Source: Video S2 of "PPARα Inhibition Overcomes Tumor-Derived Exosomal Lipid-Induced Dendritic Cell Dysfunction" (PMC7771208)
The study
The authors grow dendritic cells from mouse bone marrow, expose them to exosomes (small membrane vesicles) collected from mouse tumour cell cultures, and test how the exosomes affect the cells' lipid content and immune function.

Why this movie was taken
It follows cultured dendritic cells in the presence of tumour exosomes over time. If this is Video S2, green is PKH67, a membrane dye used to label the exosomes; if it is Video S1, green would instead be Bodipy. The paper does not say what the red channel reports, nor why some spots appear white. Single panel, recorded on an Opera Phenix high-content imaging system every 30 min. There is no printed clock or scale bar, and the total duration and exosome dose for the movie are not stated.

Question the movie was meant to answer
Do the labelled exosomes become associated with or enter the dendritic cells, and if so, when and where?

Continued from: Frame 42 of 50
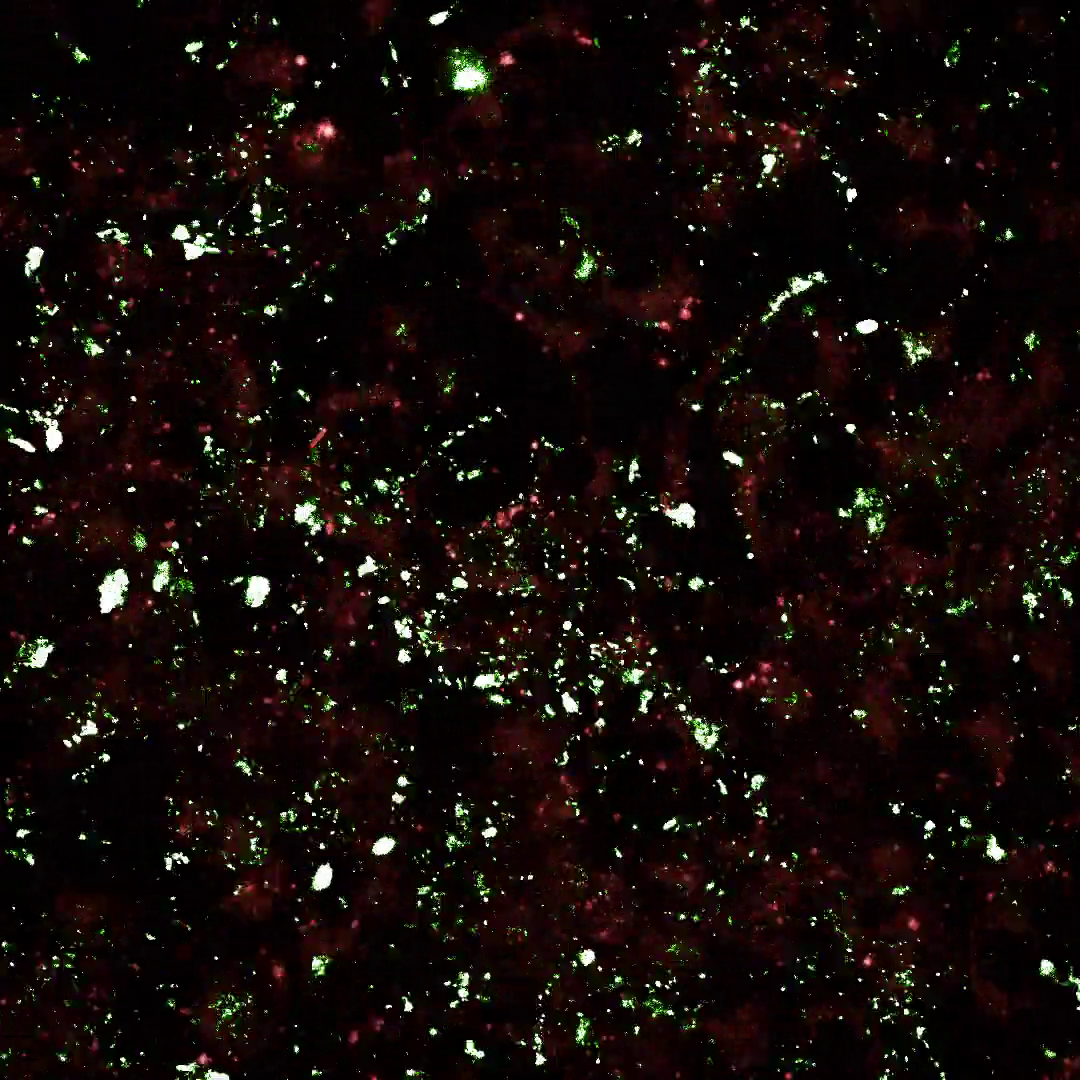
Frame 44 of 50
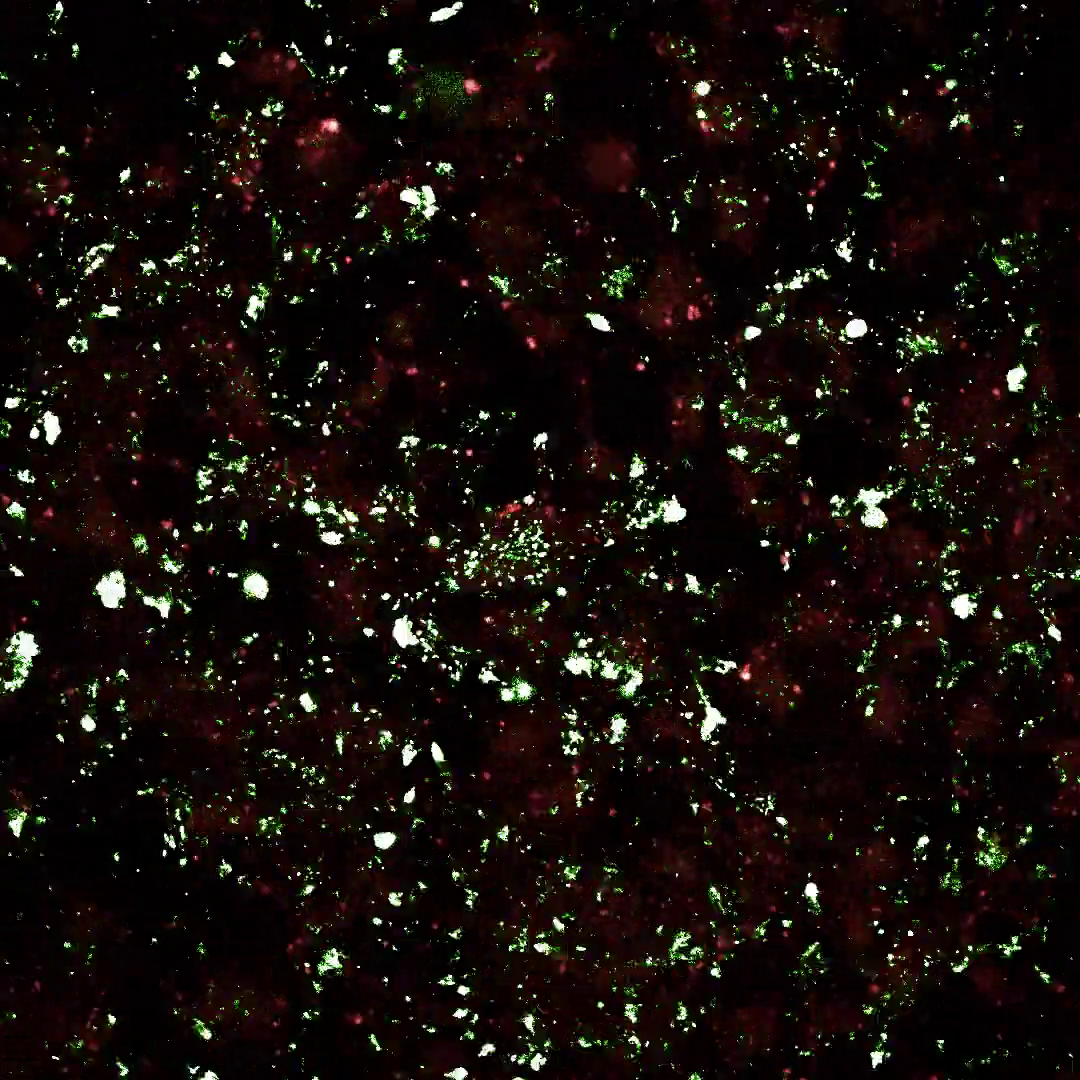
Label-bearing dendritic cells mainly gather PKH67 cargo into denser groups between 20.5 and 21.5 hours. Just above mid-field, scattered puncta over second-marker cytoplasm become, in two successive steps, a dense, cell-sized oval of many separate spots. This suits endosomes collecting in one cell, or a spread cell contracting with its load. The spots fill the patch rather than outline it, which favours entry somewhat, though vesicles on the upper or lower membrane would look the same. Below it, an arc of fine puncta condenses into larger clumps, probably as endosomes or bound vesicles cluster.

Near the upper margin, the dense body loses its core within half an hour, and its halo then fades in place while a neighbouring second-marker spot persists. The rounded carrier I proposed may have lifted from the focal plane, or its solid core may have been a separate aggregate that left; degradation is less likely at this speed.

On the right-hand process, the string breaks into clumps along roughly the same course. The two large bodies on the left stay put, as rounded, immobile loaded cells would.

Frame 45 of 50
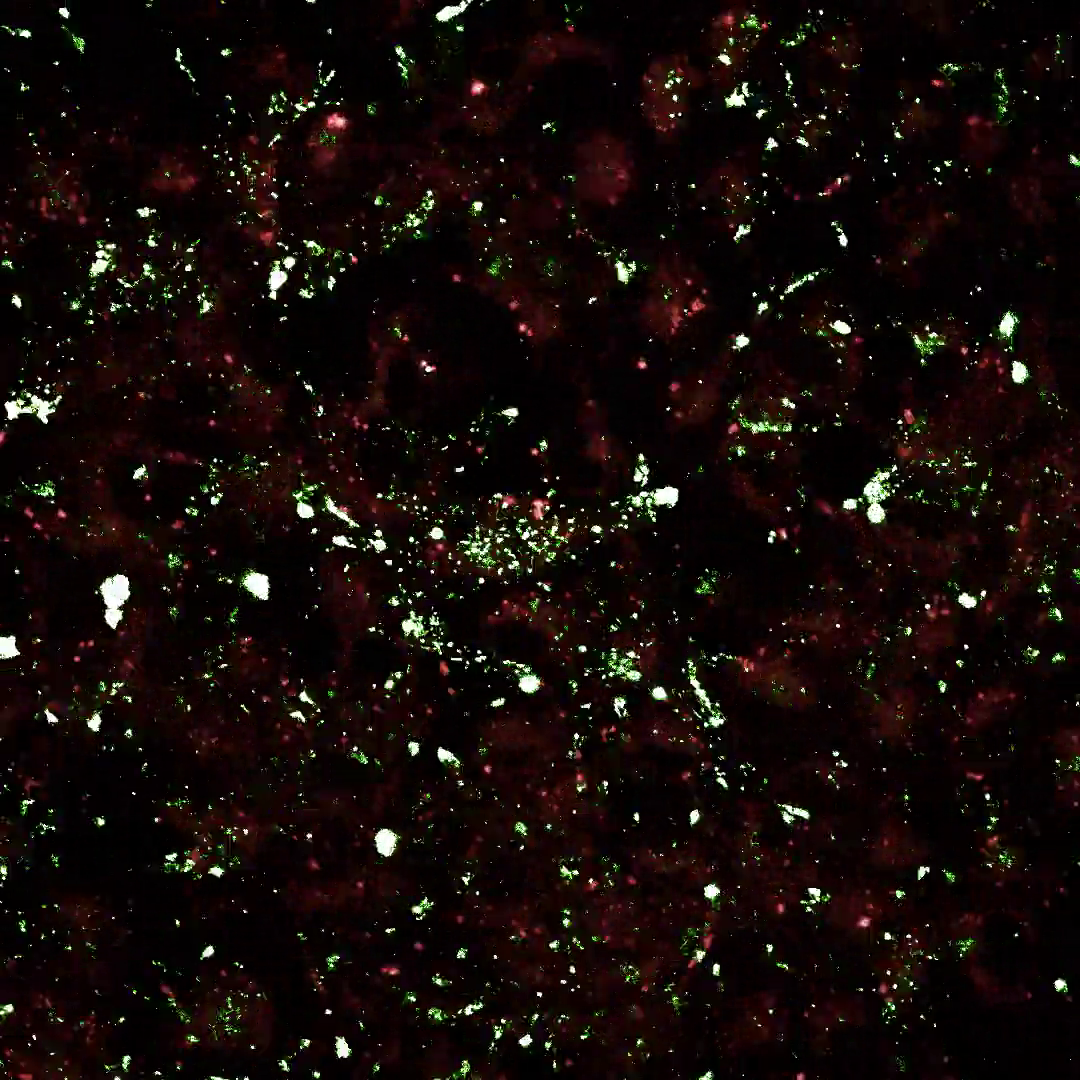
Label-bearing dendritic cells keep redistributing PKH67 cargo between 21.5 and 22 hours, without a field-wide gain. The cell-sized oval just above mid-field holds its many separate spots in place, which fits a stable endosomal load, although surface-bound vesicles could also persist. Beneath it, one clumped group loosens into a granular patch beside a compact body. The cargo on the right-hand process stretches from a dense clump back into a string, again suggesting that the process shortens and re-extends.

On the left, one large body gains a small lower lobe as the angular cluster beside it disappears, perhaps because a cell has drawn the two together; its neighbour still stays put. Near the left edge, separate bodies give way to a jagged, branching cluster, perhaps as a carrier spreads.

Fine specks thin while the second marker brightens, so focus probably contributes to the apparent loss. Entry remains unproven.

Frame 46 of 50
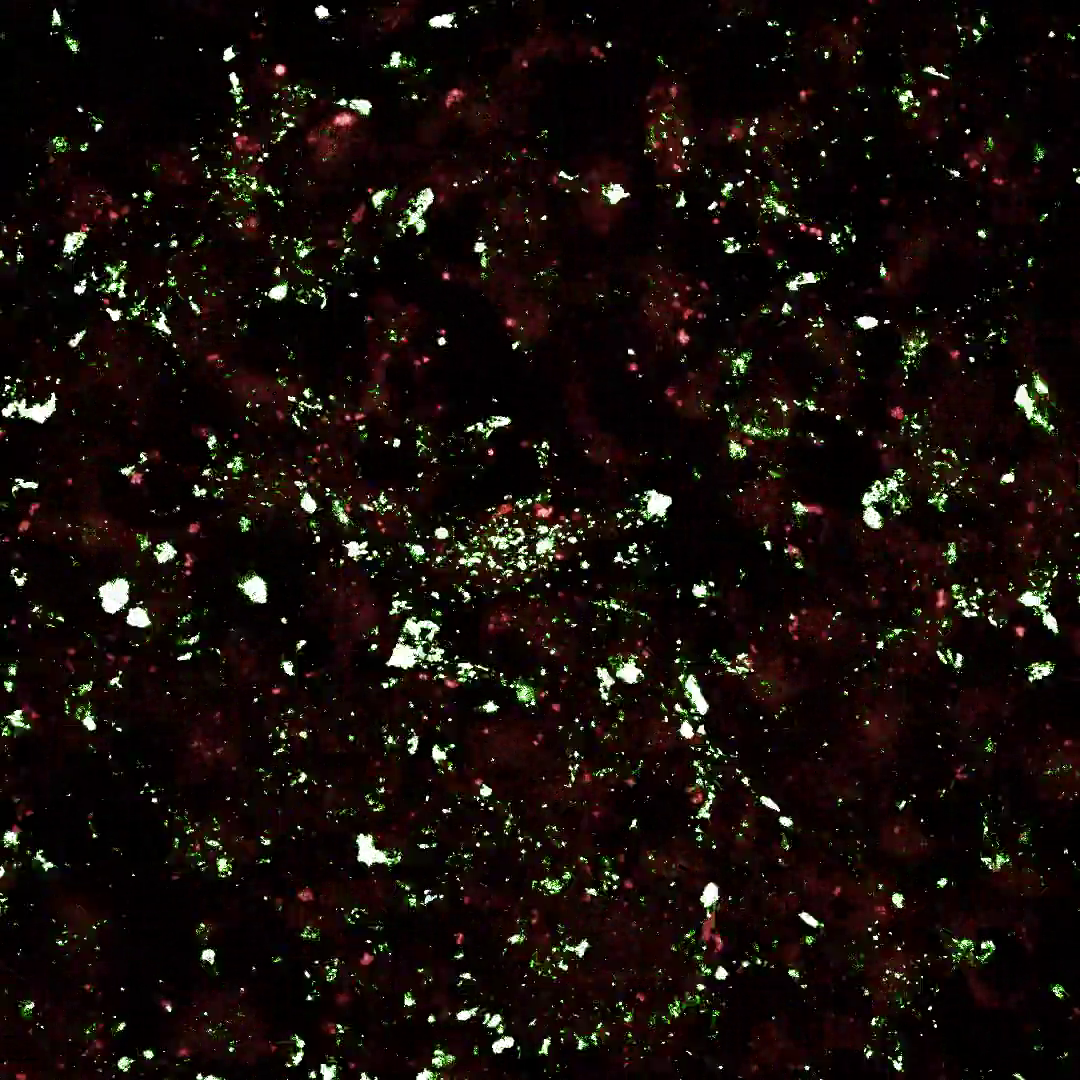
Label-bearing dendritic cells keep repacking PKH67 cargo between 22 and 22.5 hours. Below and left of the cell-sized oval, a loose granular patch becomes a larger, partly ring-shaped group with a dense body at one edge. A contracting cell probably pulled endosomes or bound vesicles together there, although a second loaded cell or an aggregate could have joined it. The oval itself keeps its many separate spots beside the second marker's puncta, strengthening the case for a stable load in one cell.

On the left, the large deposit's lower lobe is now a separate body beside it, so the two probably only touched, and my suggestion that a cell had drawn them together is weaker. The jagged cluster at the left edge fuses into a more solid band, as if its carrier retracted its branches. Toward the right, a granular patch bends into an arc with a dense end, perhaps following a cell margin.

Label looks somewhat brighter, but one interval cannot establish new uptake, and entry remains unproven.

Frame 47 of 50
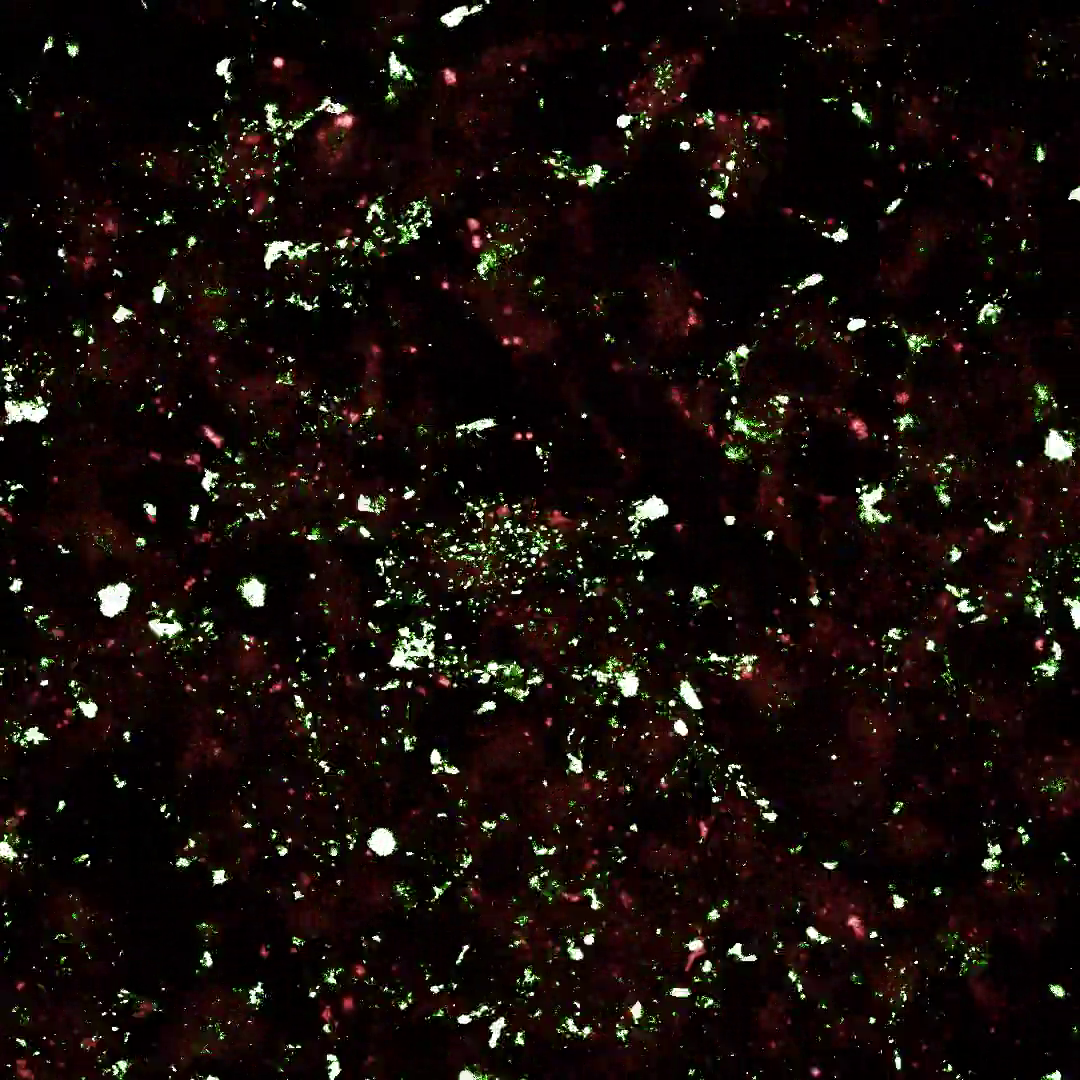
Label-bearing dendritic cells mostly spread and break up their PKH67 cargo between 22.5 and 23 hours, while a few draw theirs together. The cell-sized oval becomes looser, with finer separate spots reaching farther left and below, as expected if its cell flattens and its endosomes or bound vesicles disperse. Neighbouring label could contribute, so its boundary as one cell is less certain. Just below, the dense edge of the partly ring-shaped group becomes granular, which argues against one solid aggregate.

On the left, the small body moves farther from its large deposit and gains a granular fringe, probably carried by a cell, while both large deposits stay put. At upper left, an elongated cluster with one dense end appears, perhaps a polarised carrier, but its source cannot be traced. Toward the right, the arc shortens into a clump, and in the lower field an irregular deposit becomes round, as a contracting cell might. There is no clear overall gain, and entry remains unproven.

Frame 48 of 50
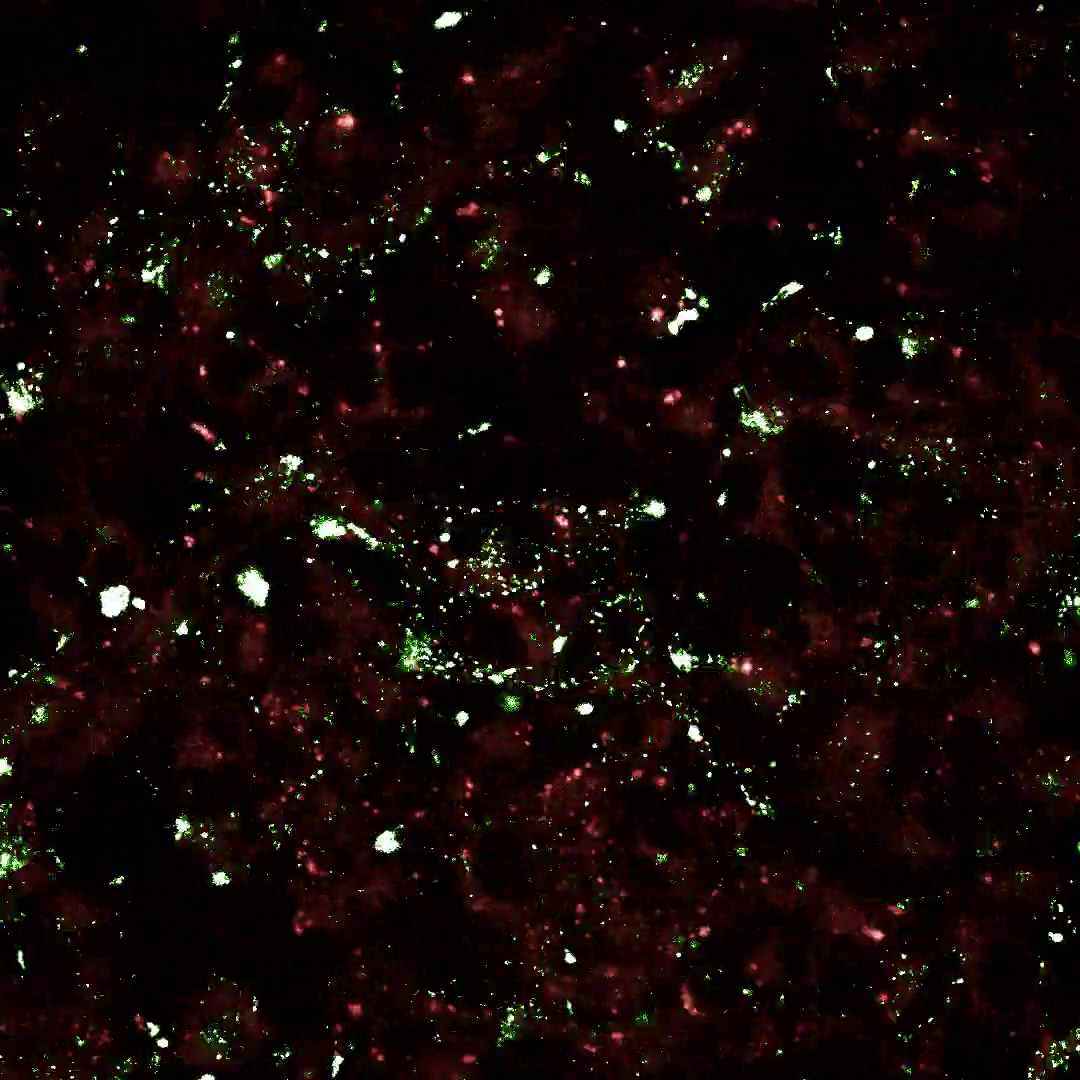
Dendritic cells appear to lose half their exosome label between 23 and 23.5 hours, but this is probably not biological. PKH67 area halves across the field within one interval while the second marker brightens and the large solid bodies stay, so the focal plane has probably moved away from the layer that holds most fine specks. Degradation or release this fast and widespread is unlikely.

Local changes must be read with that in mind. The cell-sized oval just above mid-field thins to a small central group of fine spots amid widely separated puncta. A flattening cell could disperse endosomes toward its periphery, but loss of focus would look the same. The dense group below it becomes a granular patch with a curved string running to the right, perhaps along a cell margin; the pattern spans second-marker cytoplasm and dark gaps, so several cells may contribute.

Left of the oval, a dense body with a tapering tail appears, resembling a polarised carrier, although its source cannot be traced. The elongated cluster at upper left is gone, and the round body lower down persists. Entry remains unproven.

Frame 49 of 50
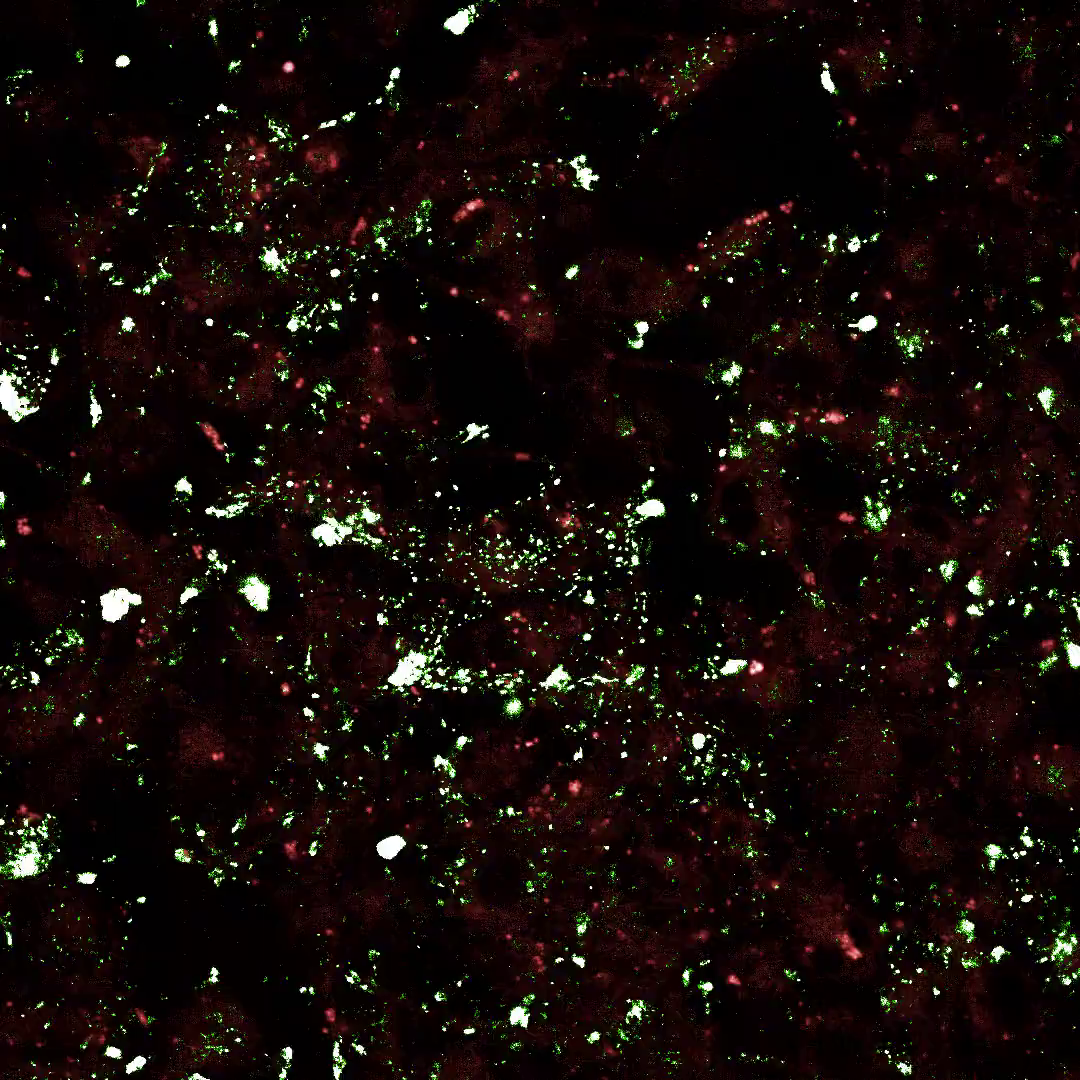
Label-bearing dendritic cells keep their PKH67 cargo between 23.5 and 24 hours, and the rebound of fine specks across much of the field supports focus, rather than degradation or release, as the main reason for the previous fall. A burst of uptake would have to be improbably fast and widespread, and the second marker dims as the specks return.

Just above mid-field, fine spots become denser again over second-marker cytoplasm and extend to the right, where they end at a fairly sharp margin beside a dark gap. Below, the granular patch regains a dense body and its string thickens along much the same course as half an hour earlier, as if endosomes or bound vesicles line a cell margin.

To the left, the polarised carrier stays put while its tail shortens into a granular fringe, probably by retraction. The two large left-hand bodies, at least one of which is probably a rounded loaded cell, and the lower one persist. Stable association is well supported; entry remains unproven.

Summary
Dendritic cells sample their surroundings by endocytosis, and in other cells exosomes taken up this way reach endosomes and lysosomes [PMC7847444]. Here, label presumed to be PKH67-marked exosomes builds up throughout. Bright label covers about 0.1% of the field at the start, 0.2% at 3 h, 0.6% at 6 h, 2% at 12.5 h and 3–4% from 22 h, apart from a dip to 2% at 23.5 h. Abrupt field-wide swings, as at 8, 23.5 and 24 h, are probably largely focal, because label rises when the second marker dims. Even the label-poor time points climb, from 0.6% at 9 h to 1.8% at 15 h and 3.1% at 22 h, so accumulation continues, more slowly late on. Settling vesicles could add to it.

From about 9 h, redistribution is also clear. Puncta formed strings along apparent processes, gathered and spread again, as expected if cells carry bound or endosomal vesicles. The left-side cell's scattered puncta condensed between 18.5 and 20.5 h into a solid body that stayed put. The second marker spread from about 16% to 30% of the field while its brightest areas dimmed, so the cell layer changes, but cell health cannot be read.

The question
The movie answers this partly. Exosome label probably becomes associated with dendritic cells. In frame 7 (3 h), 43% of specks lie over cytoplasm covering 18% of the field, against 22% over 15% at the start. Frames 11–19 show a loaded cell at a field corner, with puncta around its cytoplasm, and frames 38–40 show label along a process outlined by the second marker. Association therefore begins within about 3 h, is uneven and keeps growing.

Entry is not established. The many spots filling a cell-sized oval in frame 44 (21.5 h) suit endosomes, but without depth or a membrane marker, surface vesicles look similar. Free dye also remains possible, since PKH dyes form particles that resemble labelled vesicles and are taken up by cells [PMC7293335]. The paper's other movie has almost no such specks, which makes a mismatch with Bodipy less likely.

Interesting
First, loading is strikingly uneven by frames 7–13. Cells may differ in maturation, since uptake differs between stages in bone-marrow cultures [PMC5944997], or simply in local exposure. I am moderately sure of the unevenness, less of its cause. Sorting high- and low-label cells, then comparing maturation markers and dextran uptake, would test this.

Second, PKH67 puncta stay largely separate from the second marker's puncta through frame 49. Vesicles may remain at the surface or in early endosomes, or the marker may report an unrelated compartment; its puncta resemble those in the paper's other movie, so neutral lipid is a guess. Confidence is low to moderate, because saturated label hides overlap. Confocal stacks with EEA1, LAMP1 and lipid-droplet markers, plus surface-dye quenching, would help.

Third, cargo condenses with the cell: separate puncta become a solid, immobile body in frames 38–42, while label on a process shortens and re-extends in frames 40–42. Rounding, endosome clustering or damage to heavily loaded cells could explain the first. Confidence is moderate for the condensation, low for the cause. Faster imaging with membrane and viability markers, actin or microtubule inhibitors, and a dye-only control would test it.

